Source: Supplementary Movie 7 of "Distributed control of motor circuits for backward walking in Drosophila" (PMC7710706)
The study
Moonwalker Descending Neurons (MDNs) run from the brain to the ventral nerve cord (VNC) and make the adult fly walk backwards. The authors look for the VNC cells they act on, and test what those cells do.

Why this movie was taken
It is part of an imaging screen of driver lines. The whole central nervous system of an adult female is dissected out and kept alive. MDNs carry the red-light-gated activator CsChrimson (this driver also labels neurons called MANs); VT062245-GAL4 drives the calcium sensor GCaMP6s (brighter when calcium rises) in cells including LUL130, a local interneuron type repeated in the thoracic segments T1, T2 and T3. Two-photon volumes of the VNC, 27 slices 6 µm apart, about 1 per second for about 1 min; average of 10 sessions. Red light lasts 20 s, from about 10 s, marked by a red square. Left: maximum projection of raw fluorescence (grey). Right: ΔF/F0, colour bar 0 (blue) to 5 (red). No scale bar or clock; orientation not stated.

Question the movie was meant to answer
Does calcium in the labelled cells change when MDNs are activated, and if so in which direction, when and where in the VNC?

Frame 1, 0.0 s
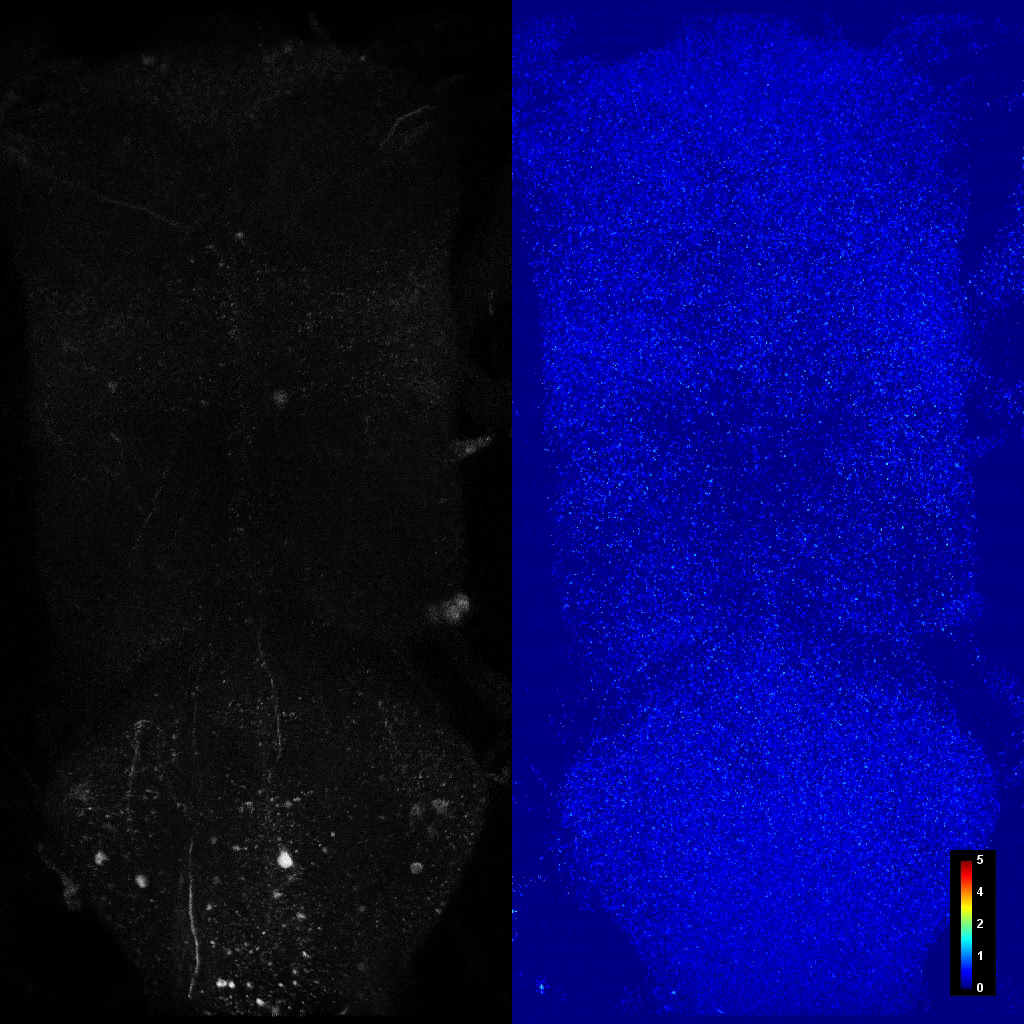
The adult fly's ventral nerve cord houses the leg motor circuits, organised as repeated thoracic segments, each with local interneurons and motor neurons for one pair of legs. MDN axons descend from the brain through these segments, so a few command-like cells can turn walking backwards by recruiting local premotor networks. LUL130, repeated in T1 to T3, is a candidate link. Red light will depolarise the MDNs through CsChrimson, and GCaMP6s in the VT062245 cells will report whether calcium rises or falls. Because the brain and cord are isolated, no moving legs can supply sensory feedback. A response could still be direct or relayed, MANs could contribute, and other cells in the driver line could respond.

The light is off and the labelled network is at baseline. Resting GCaMP6s fluorescence is low: a few cell bodies and thin neurites stand out, mostly in the half of the cord that tapers, while the neuropil is faint. ΔF/F0 sits near zero throughout, and its scattered specks look like noise in dim tissue, forming no cell or tract. This sensor reveals rises from such a dim baseline more readily than inhibition, so quiet here does not prove the neurons are silent.

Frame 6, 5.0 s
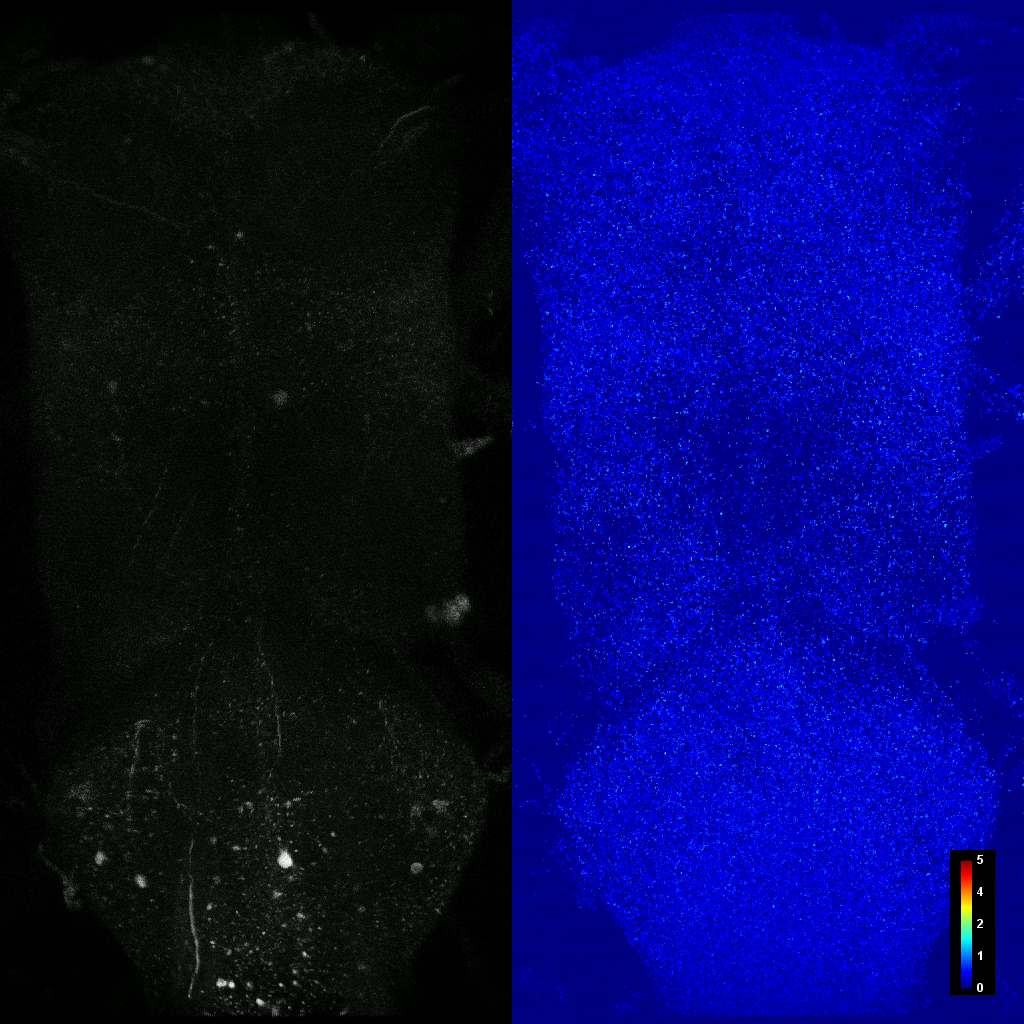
The labelled neurons stay at baseline. The light is still off, and over these 5 s no cell body, neurite or patch of neuropil in any segment builds a calcium rise. The same somata and thin neurites keep roughly their resting GCaMP6s fluorescence, and a few fine processes that look slightly clearer change no more than they flicker from one volume to the next. ΔF/F0 remains near zero with shifting specks.

This steadiness tells us that the isolated cord shows no drifting or repeating rise before MDNs are driven, and that the scanning laser is not visibly recruiting the network through CsChrimson, although a constant effect would be hidden in F0. Because ten sessions are averaged, spontaneous bursts at different times in each would largely cancel, so individual cells may still be active. A later rise locked to the red light should therefore stand out clearly.

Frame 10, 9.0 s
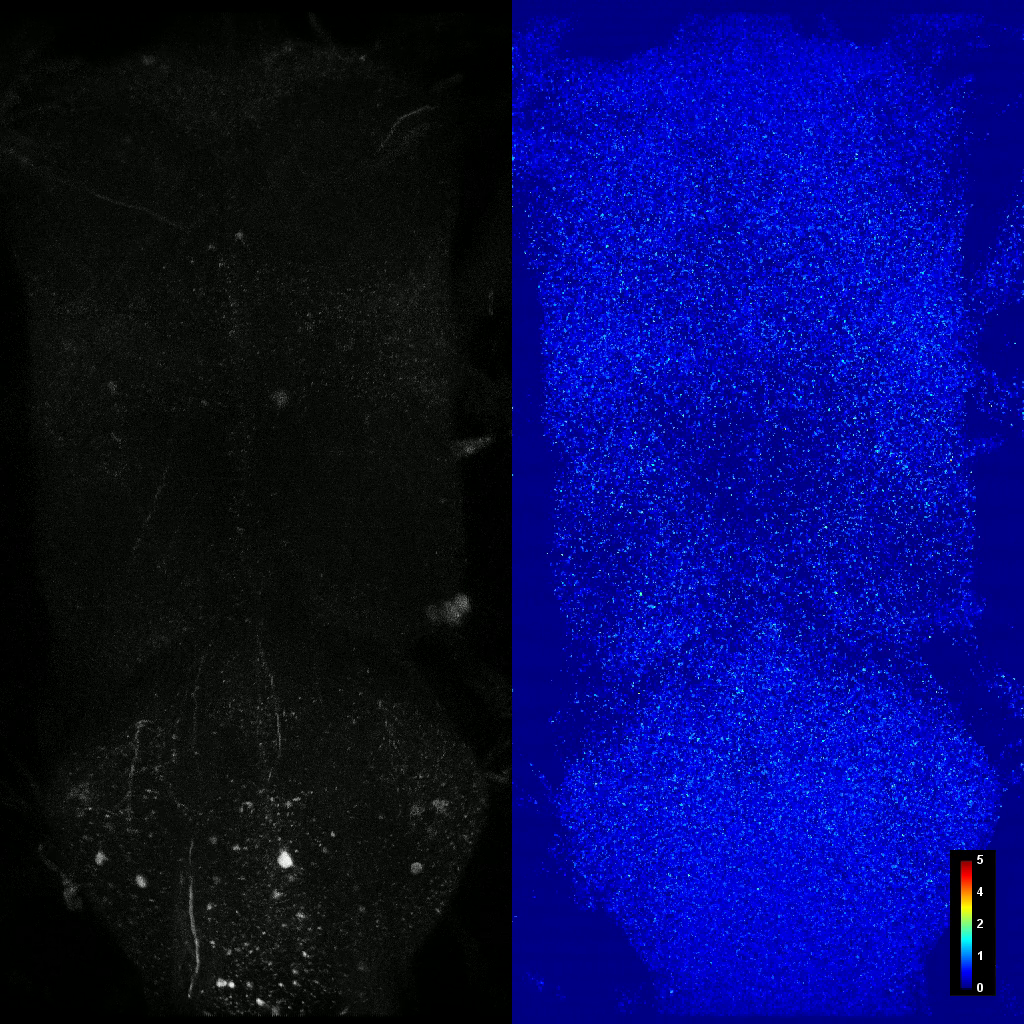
The labelled neurons are still at rest, and no red-light marker has appeared, so there is no sign yet that MDNs are being driven. Somata and longitudinal neurites in the tapering half of the cord keep their resting GCaMP6s fluorescence, and the sparse thoracic processes show no sustained gain.

In the last volume, ΔF/F0 becomes more speckled throughout the cord, but the specks join into no soma, tract or segmental patch of neuropil, and raw fluorescence does not rise with them. LUL130 neurons responding to MDNs should instead brighten along their own arbors, probably in a pattern repeated across T1 to T3. The study's movies of other labelled cells (Movies 3 and 5) show the same step at the same volume, so it is very probably the end of the baseline used for F0, rather than early recruitment or leaking light. A weak diffuse response would have to exceed this noise.

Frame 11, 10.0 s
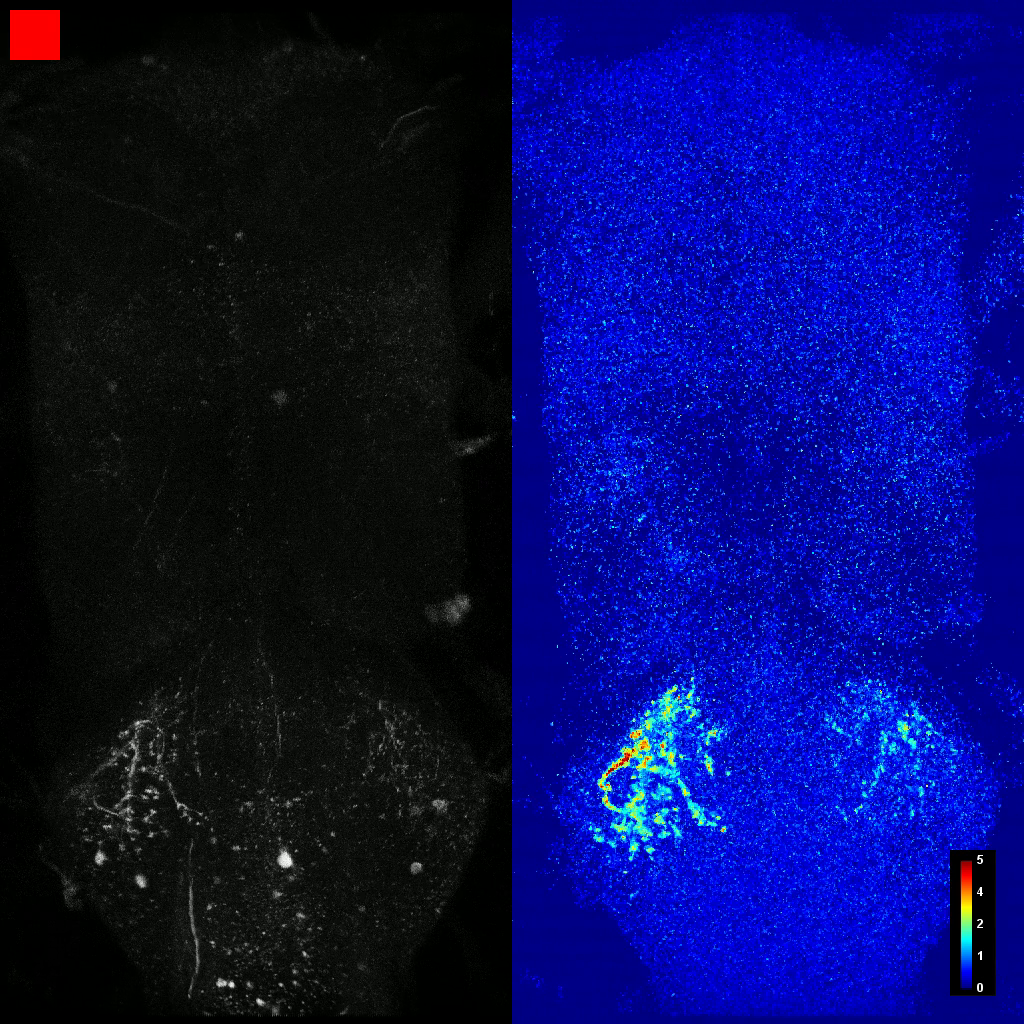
As MDNs are driven, labelled neurons near the tapering end switch on within about one volume: calcium rises in two lateral arbors, probably the T3 (hindleg) neuropils, judging by their place just ahead of the taper. ΔF/F0 reaches 2 to 5 along a curved neurite and its branches on one side, but mostly 1 to 2 on the other, and the same branches brighten in raw fluorescence.

The response is therefore excitatory and segmentally biased, fitting LUL130 in T3, although other cells in the line could contribute. Volumes of 1 s cannot separate direct synaptic drive from a fast relay. The side difference may reflect uneven expression, imaging depth or drive.

Two cell bodies beside each arbor join in at once, brightening by about 25 to 40% in raw fluorescence, although this hardly shows yet in ΔF/F0. The bright midline soma and the long posterior neurite do not change, so not every labelled cell is recruited. A middle segment, probably T2, gains about 15% along a few processes, weak but already a real rise. With the cord-wide background not rising, light leak cannot explain these responses.

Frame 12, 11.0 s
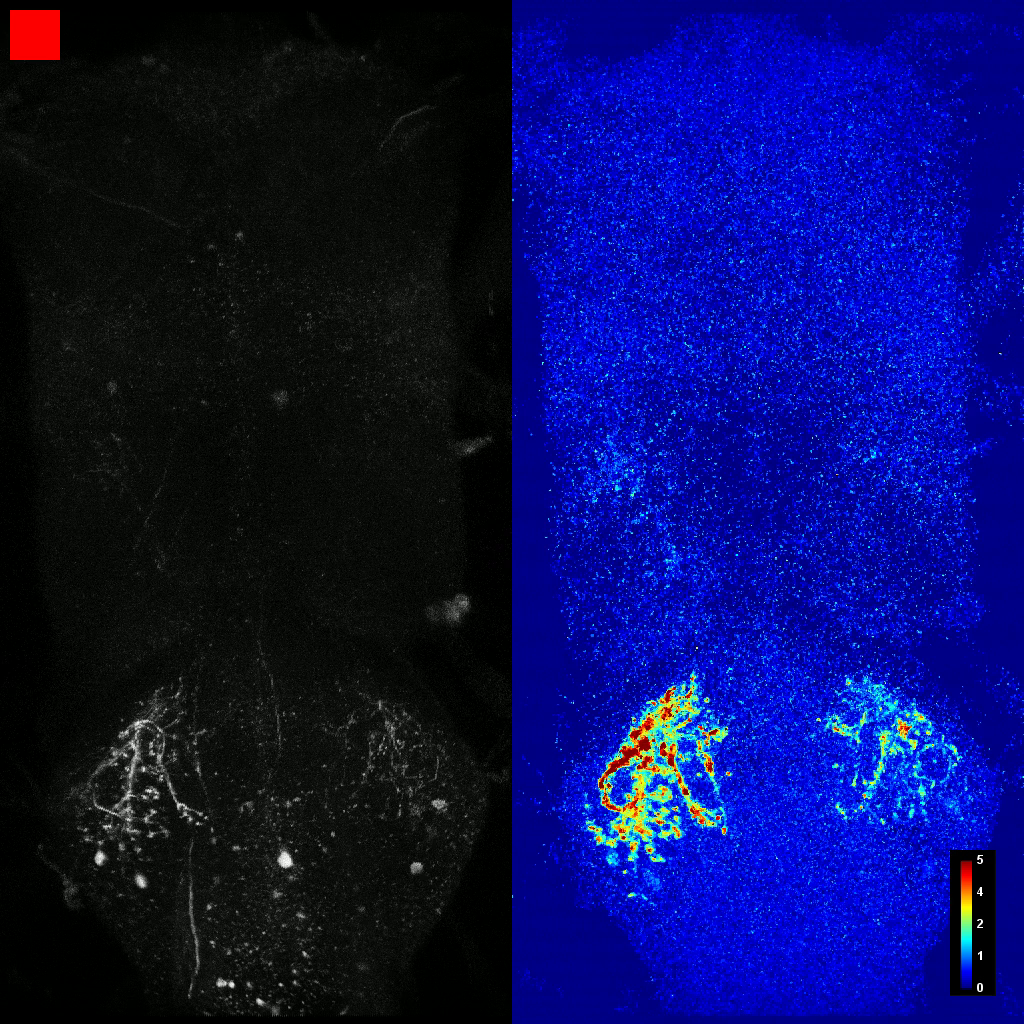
Calcium is still climbing in both probable T3 arbors, so MDN activation is holding these neurons in an excited state beyond the onset. On the stronger side, the main neurites reach the top of the ΔF/F0 scale (so any further rise there is hidden) and finer branches reach about 2 to 4. The weaker side lags in amplitude but now shows branches at 1 to 3, with hotter spots and a thin lateral loop that roughly mirrors the curved neurite opposite. This similar shape suggests matching left and right neurons of one type, as expected for LUL130, driven or labelled unequally.

Continued firing probably adds to the rise, but slow GCaMP6s kinetics would also stretch it. The cell bodies climb with their arbors: the two on each side are now about 50 to 75% brighter than at rest in raw fluorescence. The middle-segment response, probably in T2, is slightly more clustered but far weaker; nothing structured appears farther forward.

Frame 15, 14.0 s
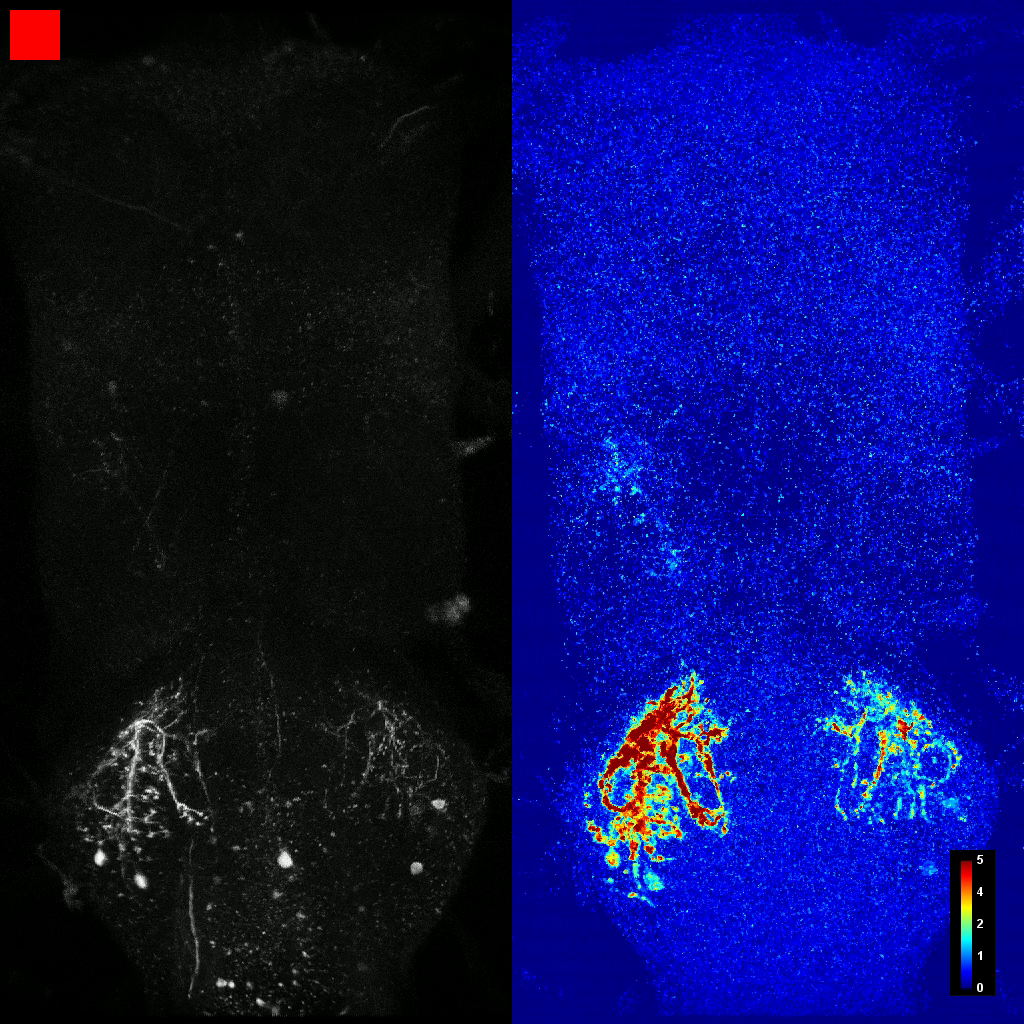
MDN drive keeps the probable T3 neurons excited, and calcium is now clearly raised in cell bodies too. On the stronger side, the thick neurites already sit at the top of the ΔF/F0 scale and finer branches climb toward it, with the steepest gain early and slower growth by 14 s. The weaker arbor gains less, though a few branches reach about 3 to 5.

Beside the stronger arbor, one soma climbs to about 2 to 4 and another to 1 to 2; two on the opposite side reach only about 1. They have risen since the first second of light, a little behind their arbors. Insect somata hang on thin neurites away from the synapses, so they probably receive attenuated depolarisation and fill with calcium more slowly. The bright soma near the midline and the posterior neurite stay unchanged, so recruitment remains selective.

The haze in probable T2 persists as two weak clusters overlying fine branches, so it is a real response. It is clear only on the side of the stronger T3 arbor, which could reflect uneven labelling, depth or drive.

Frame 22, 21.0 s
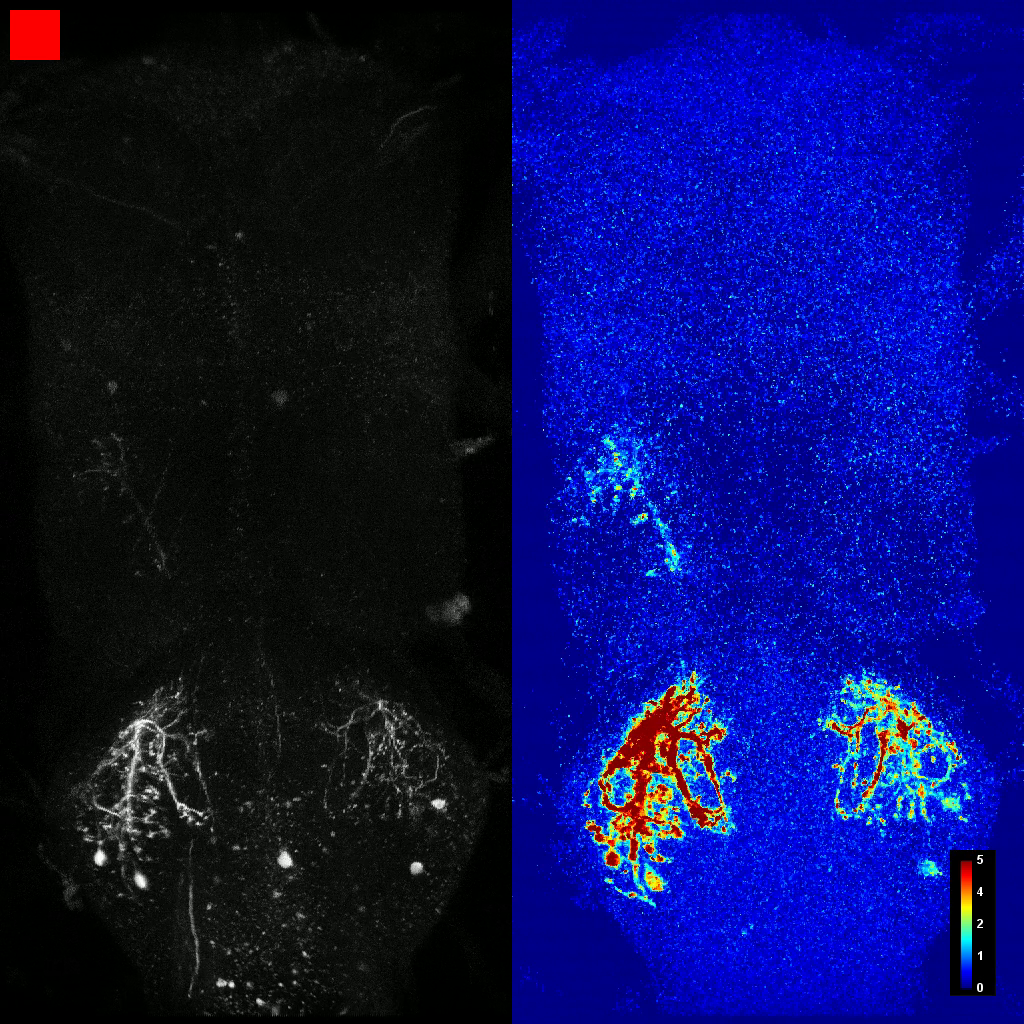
With MDNs still driven, excitation persists about 11 s into the light, and the weak probable T2 response is now clearly neuronal. A lateral tuft of branches gains calcium gradually to about 1 to 3, joined by a neurite slanting back toward the midline, and the same processes emerge in raw fluorescence. Two small somata just ahead of the tuft brighten too, by about 40% and 20%, and are candidates for its cell bodies, so it may belong to one or two cells, perhaps the T2 LUL130. The rise is slower than in similarly dim T3 branches, so it is not only weak signal climbing out of noise; weaker or relayed MDN input is more likely.

In probable T3, the stronger arbor gains only slightly, suggesting a near-plateau, though its thickest neurites are off scale. The weaker arbor is still climbing, with roughly half as much again as at 14 s. Somata also climb: on the stronger side one reaches about 5 and the other about 3, while the opposite pair reach about 2. This continued lag fits slow calcium build-up in cell bodies far from the synapses. The midline soma and posterior neurite stay unchanged, and probable T1 neuropil shows no structured response.

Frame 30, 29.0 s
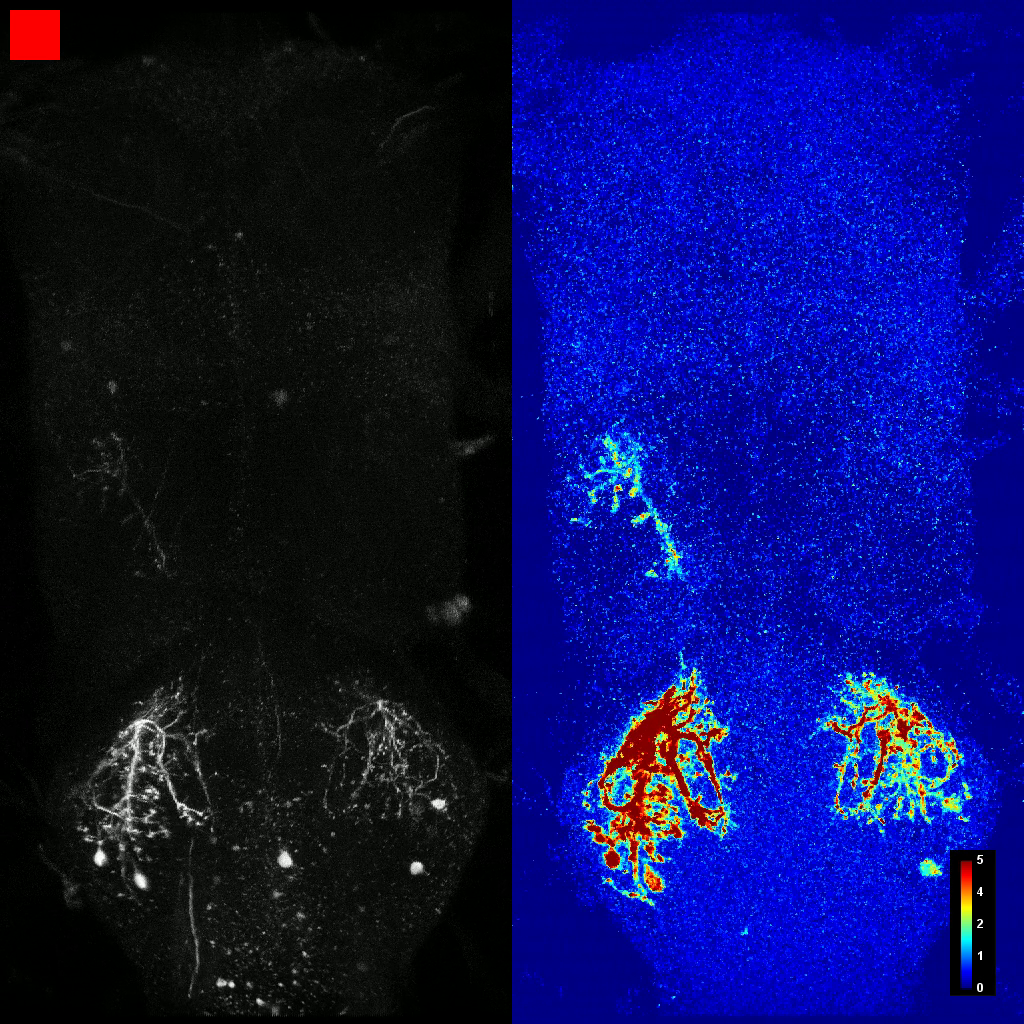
The labelled neurons stay excited through nearly the full 20 s of MDN drive, with no visible decline, so the input to them outlasts a brief onset burst. Calcium in the stronger probable T3 arbor holds near plateau, though its thick neurites are off scale and mild adaptation there would be hidden. The weaker arbor is still filling, about 20 to 30% more than at 21 s, with fine branches at about 2 to 4. Half of the total rise took about 1 s in the stronger arbor's thick neurites, about 3 s in the weaker one's and about 7 s in probable T2, so the more weakly driven processes also build up more slowly. That could reflect gradually recruited or relayed input, or slow calcium accumulation; averaging hides the firing pattern of single sessions.

Somata still gain. The pair on the weaker side reach about 2 to 3, and the second soma on the stronger side about 4. In probable T2, the slanting neurite becomes more continuous at about 1 to 3, and the two somata ahead of the tuft are now about 40 to 55% above rest. The opposite side of T2 shows a faint patch of branches, about 10% above rest, so T2 recruitment is very unequal rather than strictly one-sided. Probable T1 neuropil shows no structured rise.

